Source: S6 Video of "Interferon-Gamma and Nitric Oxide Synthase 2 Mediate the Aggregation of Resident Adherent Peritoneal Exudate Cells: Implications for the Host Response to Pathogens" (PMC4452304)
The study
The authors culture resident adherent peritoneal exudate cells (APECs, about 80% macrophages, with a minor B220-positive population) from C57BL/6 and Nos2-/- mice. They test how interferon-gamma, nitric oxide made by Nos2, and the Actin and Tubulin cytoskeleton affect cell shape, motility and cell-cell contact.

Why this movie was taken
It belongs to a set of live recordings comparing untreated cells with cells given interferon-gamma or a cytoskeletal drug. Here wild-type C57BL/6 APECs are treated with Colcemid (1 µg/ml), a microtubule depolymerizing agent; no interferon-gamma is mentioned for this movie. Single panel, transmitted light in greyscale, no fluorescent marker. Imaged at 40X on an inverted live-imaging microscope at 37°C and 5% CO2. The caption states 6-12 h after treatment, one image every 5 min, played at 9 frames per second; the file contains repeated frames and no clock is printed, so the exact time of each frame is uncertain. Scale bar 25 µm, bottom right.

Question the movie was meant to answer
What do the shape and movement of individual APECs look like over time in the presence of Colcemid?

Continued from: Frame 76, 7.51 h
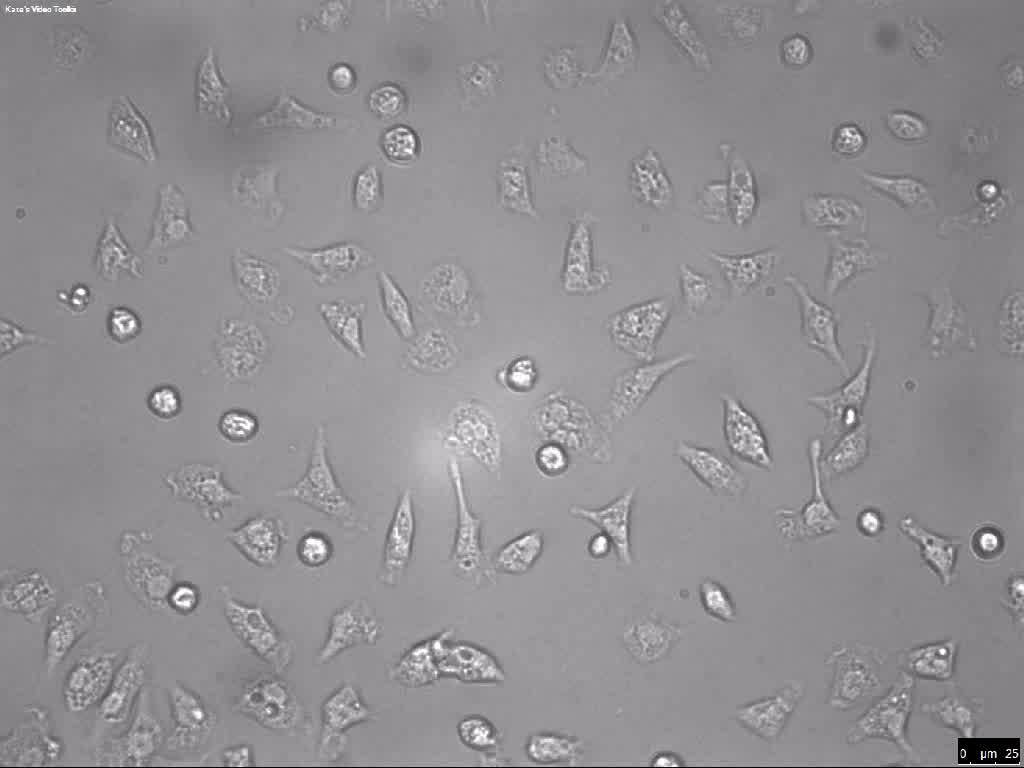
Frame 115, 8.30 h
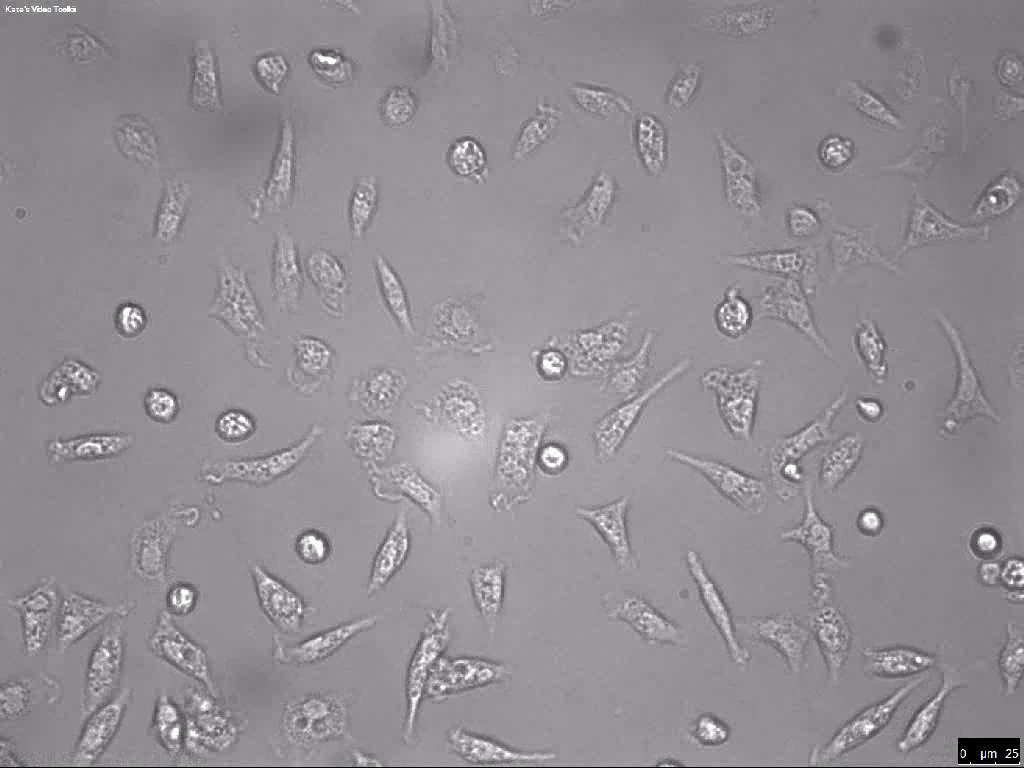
Without dynamic microtubules, a macrophage can reverse its direction by making its old tail the new front. The central tailed cell first pushes its body further away and to one side, stretching the tail while its tip stays nearly fixed. Within one image interval, near 7.9 h, the body then recoils toward that tip; it opens a ruffled fan there and advances, trailing its former front. Probably the old rear adhesion outlasted those at the front, myosin tension pulled the body back, and Actin assembly restarted at the anchored end.

Many macrophages are now spindle-shaped. One three-pointed cell draws two corners in and becomes elongated with a ruffled end, while another keeps its three points throughout. Several bright round cells neither spread nor move, so the population responds unevenly.

The small bright cell soon leaves the triangular macrophage and keeps travelling, making that contact brief. The lower central pair remains touching even as one member stretches into a spindle, which suggests some adhesion, though of unknown type.

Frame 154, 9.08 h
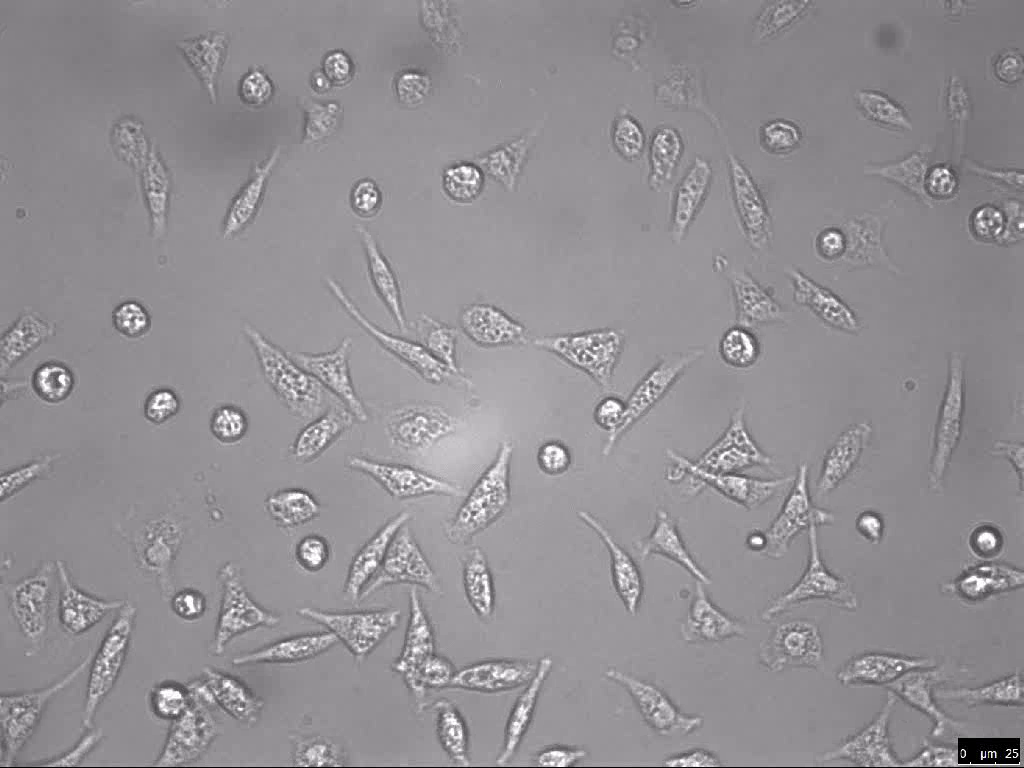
Macrophages under Colcemid are trading broad, ruffled sheets for tapered spindles and concave triangles, so Actin and adhesions alone can build pointed, polarized shapes. The ragged rectangular cell near the centre narrows at one end and becomes a pointed, diamond-like cell. Probably myosin tension draws the margins inward between a few persistent adhesions.

A neighbouring spindle sprouts a side arm within about ten minutes, then stays three-pointed for roughly half an hour. The ragged cell above it is the same tailed cell that reversed earlier, and it now turns again: it crawls down past this neighbour, stretches a long curved tail, then retracts the tail into its body and lies alongside as a short spindle. This time the rear adhesion holds and then releases, whereas before the body recoiled to the anchor, so one cell can resolve the same tension either way.

The lower central pair still touches, now with a round body at the junction, either a lobe or a third cell. Nearby, another triangular cell meets a spindle tip. Several bright round cells remain unspread and almost stationary, so the response stays uneven.

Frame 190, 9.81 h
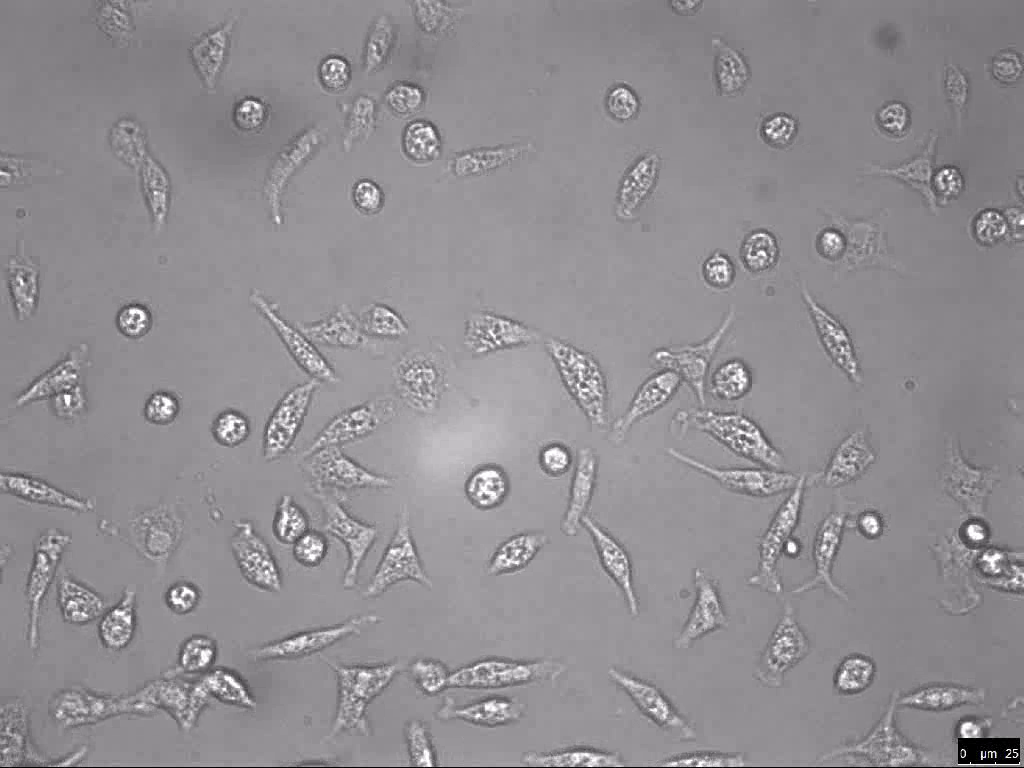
Without dynamic microtubules, macrophage shape and contact remain reversible: a large central spindle shortens into an oval near 9.3 h, re-extends, then rounds from about 9.5 h and by 9.6 h is a bright sphere. Probably its end adhesions release and cortical tension gathers the body in. Colcemid can also arrest dividing cells as round forms, but the chromosomes cannot be seen here. Rounding is not population-wide, because a long spindle on the far right flattens into a thin, irregular sheet.

Migration also persists. A broad triangular macrophage above the lower central pair becomes compact and travels about a cell length in one direction. Another stretches a thin tail from about 9.3 h; near 9.7 h its body springs to the tail's tip within one image interval and becomes a compact oval. Probably the rear adhesion outlasted those at the front, as in the earlier tailed cell. A neighbour keeps three concave sides throughout.

The lower central pair finally separates after its left member spreads into a ragged sheet, so that adhesion, if any, was reversible. The round body stays with the right-hand spindle, making it unlikely to be a lobe of the departing cell.

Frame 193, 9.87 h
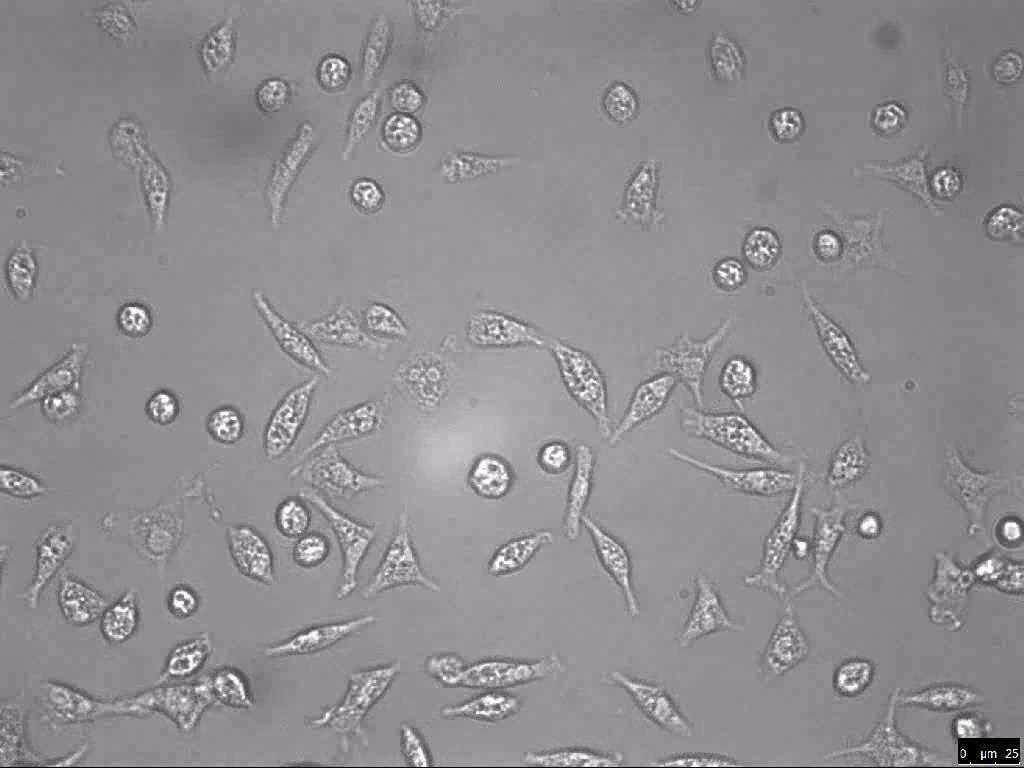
Without dynamic microtubules, the macrophages keep their tapered forms by constant local remodelling, and one short step is enough to change a cell's plan. A broad, concave-sided cell in the lower centre draws in its corners and becomes a diagonal spindle with a ragged end. The angular cell above it narrows and lengthens one arm toward its neighbour. Probably myosin tension pulls in margins between adhesions while Actin assembly continues at the tips. An oval cell above the centre instead opens a ragged foot at one end, and a faint sheet at the far right gathers into a compact, folded body.

Rounding remains reversible in some cells: a round cell above the lower-left chain becomes a pointed oval. The large central sphere stays round, so its arrest is longer-lived, for unknown reasons.

Near the top, one round cell shifts about a diameter and another comes to touch its round neighbour, so my "almost stationary" does not fit all round cells; crawling or loose attachment could explain this.

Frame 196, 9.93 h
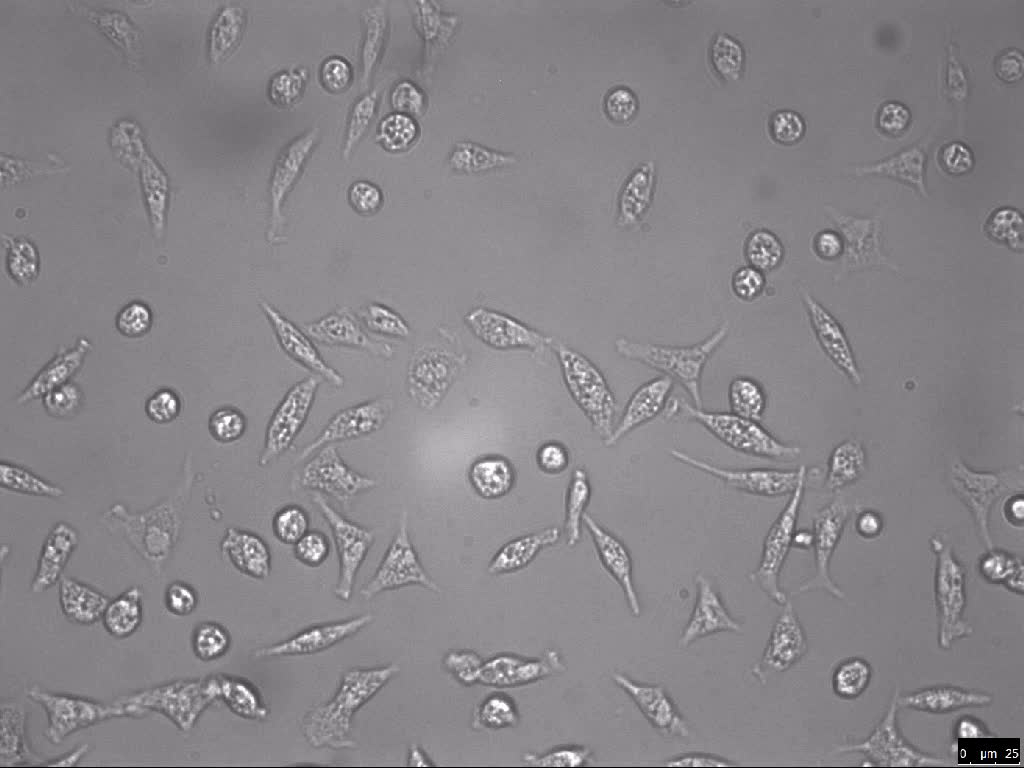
Under Colcemid, the macrophages commit to an edge only briefly: one roughly five-minute step reverses several of the shape changes I just described. The pointed oval above the lower-left chain becomes a sphere again, so its respreading was transient, and the oval cell above the centre withdraws its ragged foot and becomes a smooth spindle. A short spindle below the lower central pair also rounds up. Probably new adhesions release and cortical myosin gathers each body in, although mitotic arrest cannot be excluded for the rounded cells.

Actin assembly wins in others. The diagonal spindle in the lower centre widens its ragged end into a broad, thin foot. An angular macrophage right of centre sends out a long arm while its other two points persist, and the folded body at the far right stretches into a ragged rod.

Near the upper right, one round cell leaves its triangular neighbour while another reaches a round neighbour, so these contacts remain loose; crawling and passive drift are both possible.

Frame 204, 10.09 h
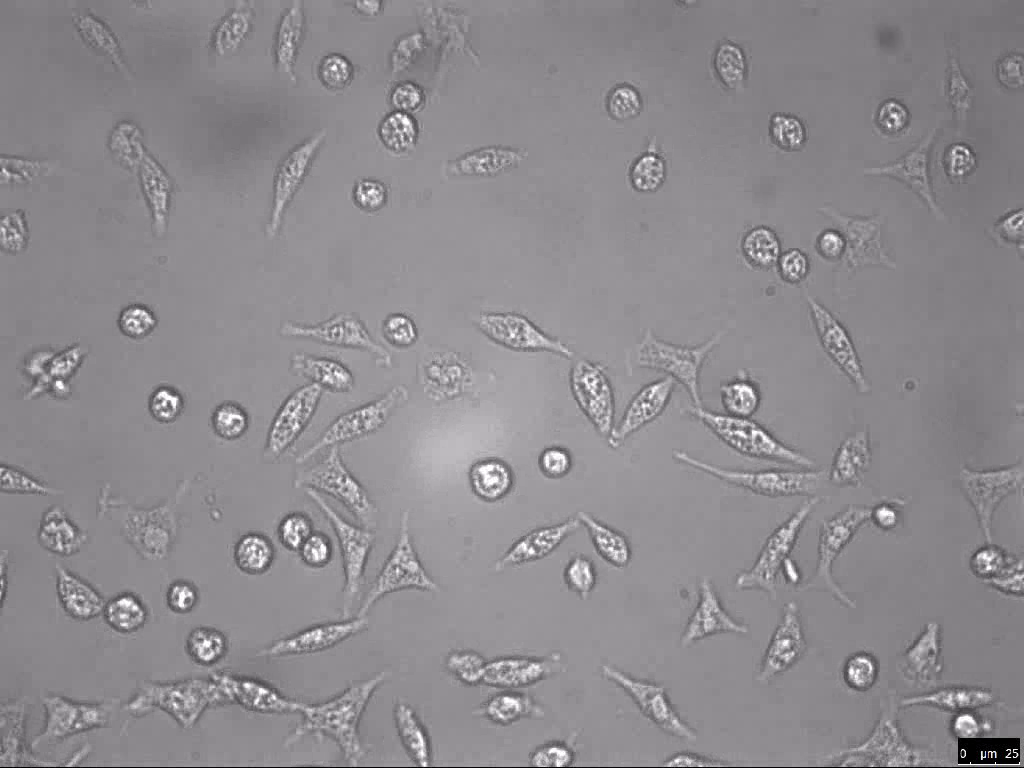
Without dynamic microtubules, contraction dominates in several macrophages, while others still crawl and make contacts. The long spindle left of centre keeps its shape briefly, then collapses toward its lower end into a curled, bright body against a neighbouring spindle, and partly reopens as a short oval. Probably its upper adhesion released first and myosin tension pulled the body toward the end still held. The smooth spindle above the centre also becomes a sphere, keeping a thin tail that fits a retraction fibre, and two ovals round up nearby. Most of these cells rounded within minutes of being elongated, which suggests detachment, although mitotic arrest remains possible.

Meanwhile, a small spindle below the central sphere shortens, moves down past the tips of two neighbours and ends as a compact oval beyond them, so Actin-based travel persists. In the lower-left chain, the compact end cell elongates until it meets the broad-footed macrophage, extending the chain; whether this involves adhesion is unknown.

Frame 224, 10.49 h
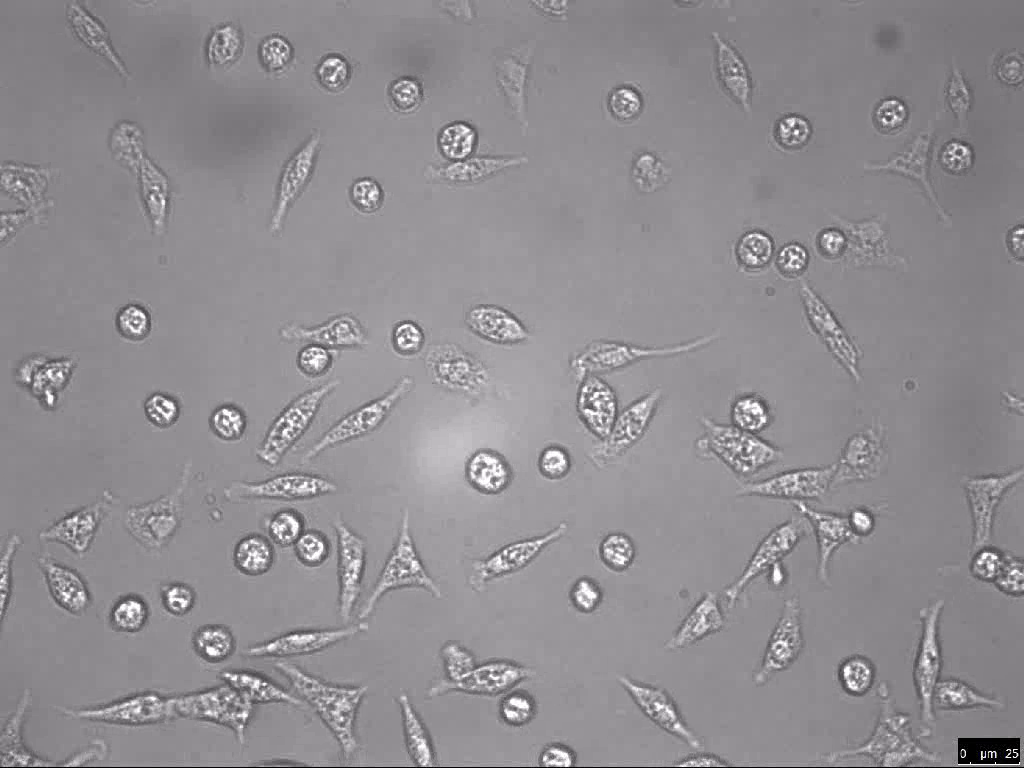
Without dynamic microtubules, macrophages still swing their long axis by growing one end and withdrawing the other. Left of centre, a diagonal spindle pushes a lobe sideways from its upper end by 10.2 h, passes through a triangular stage, then loses its lower tail and becomes a near-horizontal spindle by 10.4 h. Probably new Actin-based adhesions hold the lobe while myosin retracts the old end. The three-pointed cell right of centre loses its triangle and gathers against the oval neighbour to its left, trailing one long tail, whereas the triangle below the central sphere keeps its points.

Rounding is more common here: an oval cell near the left-hand spindles becomes a sphere and stays so, and one of the two tip-to-tip spindles rounds up and separates. The tailed sphere above the centre withdraws its tail and then, within one image interval near 10.2 h, collapses into a faint, granular remnant with one small bright lobe. The remnant hardly changes afterwards, unlike living flat cells, so this cell probably died and lost its contents, and rounding can precede death.

Near the top, a round cell leaves its partner and settles against a spindle, by crawling or drift.

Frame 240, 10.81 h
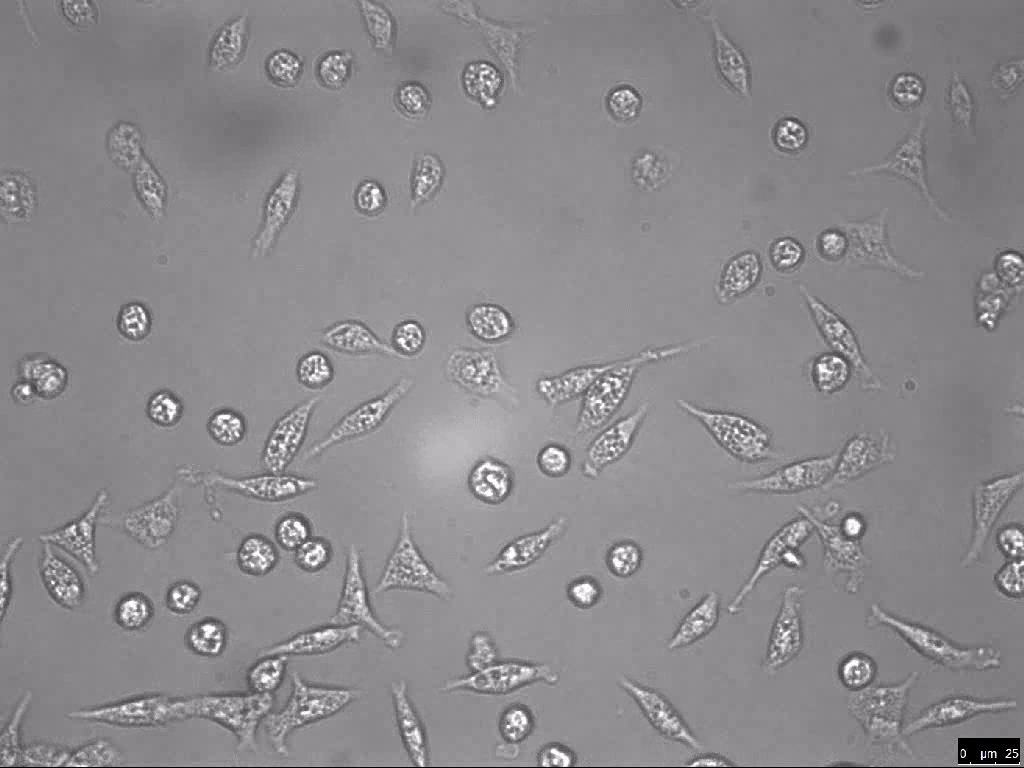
Without dynamic microtubules, a macrophage can still build a front and pull its body after it. The upright spindle left of the persistent triangle spreads a ruffled fan from its lower end by 10.55 h, then moves downward with a narrowing rear, ending as a three-cornered cell touching the spindle below. Probably Actin assembly and new adhesions anchor the fan while myosin draws the rear forward. The long-tailed cell right of centre advances its opposite end while its tail stays extended, again fitting a slowly releasing rear.

Round cells move too. The one beside a spindle near the top elongates as it leaves, travels more than a diameter within about ten minutes, then rounds up again. This favours crawling over the drift I allowed earlier. Another reaches a long spindle right of centre by 10.59 h and stays beside it.

The central sphere remains round and the triangle keeps its points, so motility stays uneven between cells.

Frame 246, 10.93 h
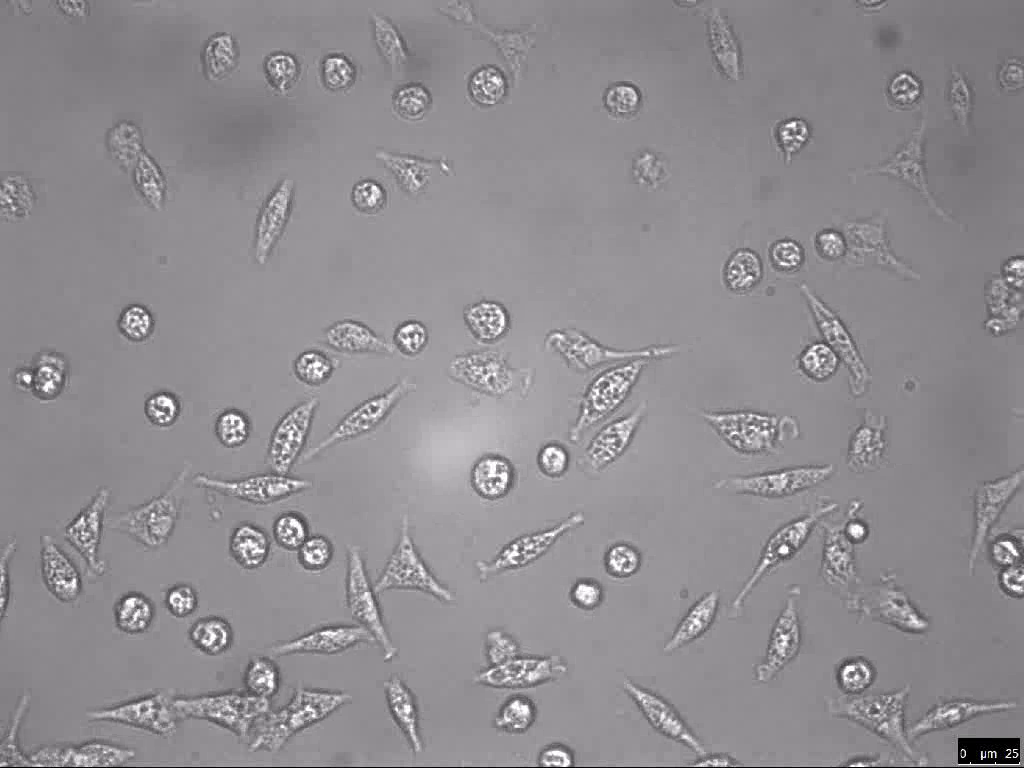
Without dynamic microtubules, another macrophage turns its old tail into a front. The spindle above the scale bar first stretches a thin tip toward the flat cell up and to its left. By 10.93 h it has gathered in its opposite ragged end and opened a broad, folded sheet at that tip, which now reaches the flat cell's lower edge. Probably adhesions hold at the tip while myosin retracts the other end and Actin assembly restarts there, as in the earlier tailed cell.

Contacts stay loose: the spindle and ragged cell right of centre part by 10.87 h, and the ragged cell shrinks. The long-tailed cell above them shortens its tail and curls a new lobe from its front, so its slow rear now follows.

Near the top, an oval macrophage flattens into a triangle, then narrows with a ragged end, while two other ovals round up. A bright particle at one spindle's flank now lies within its outline; uptake or simple overlap could explain it.

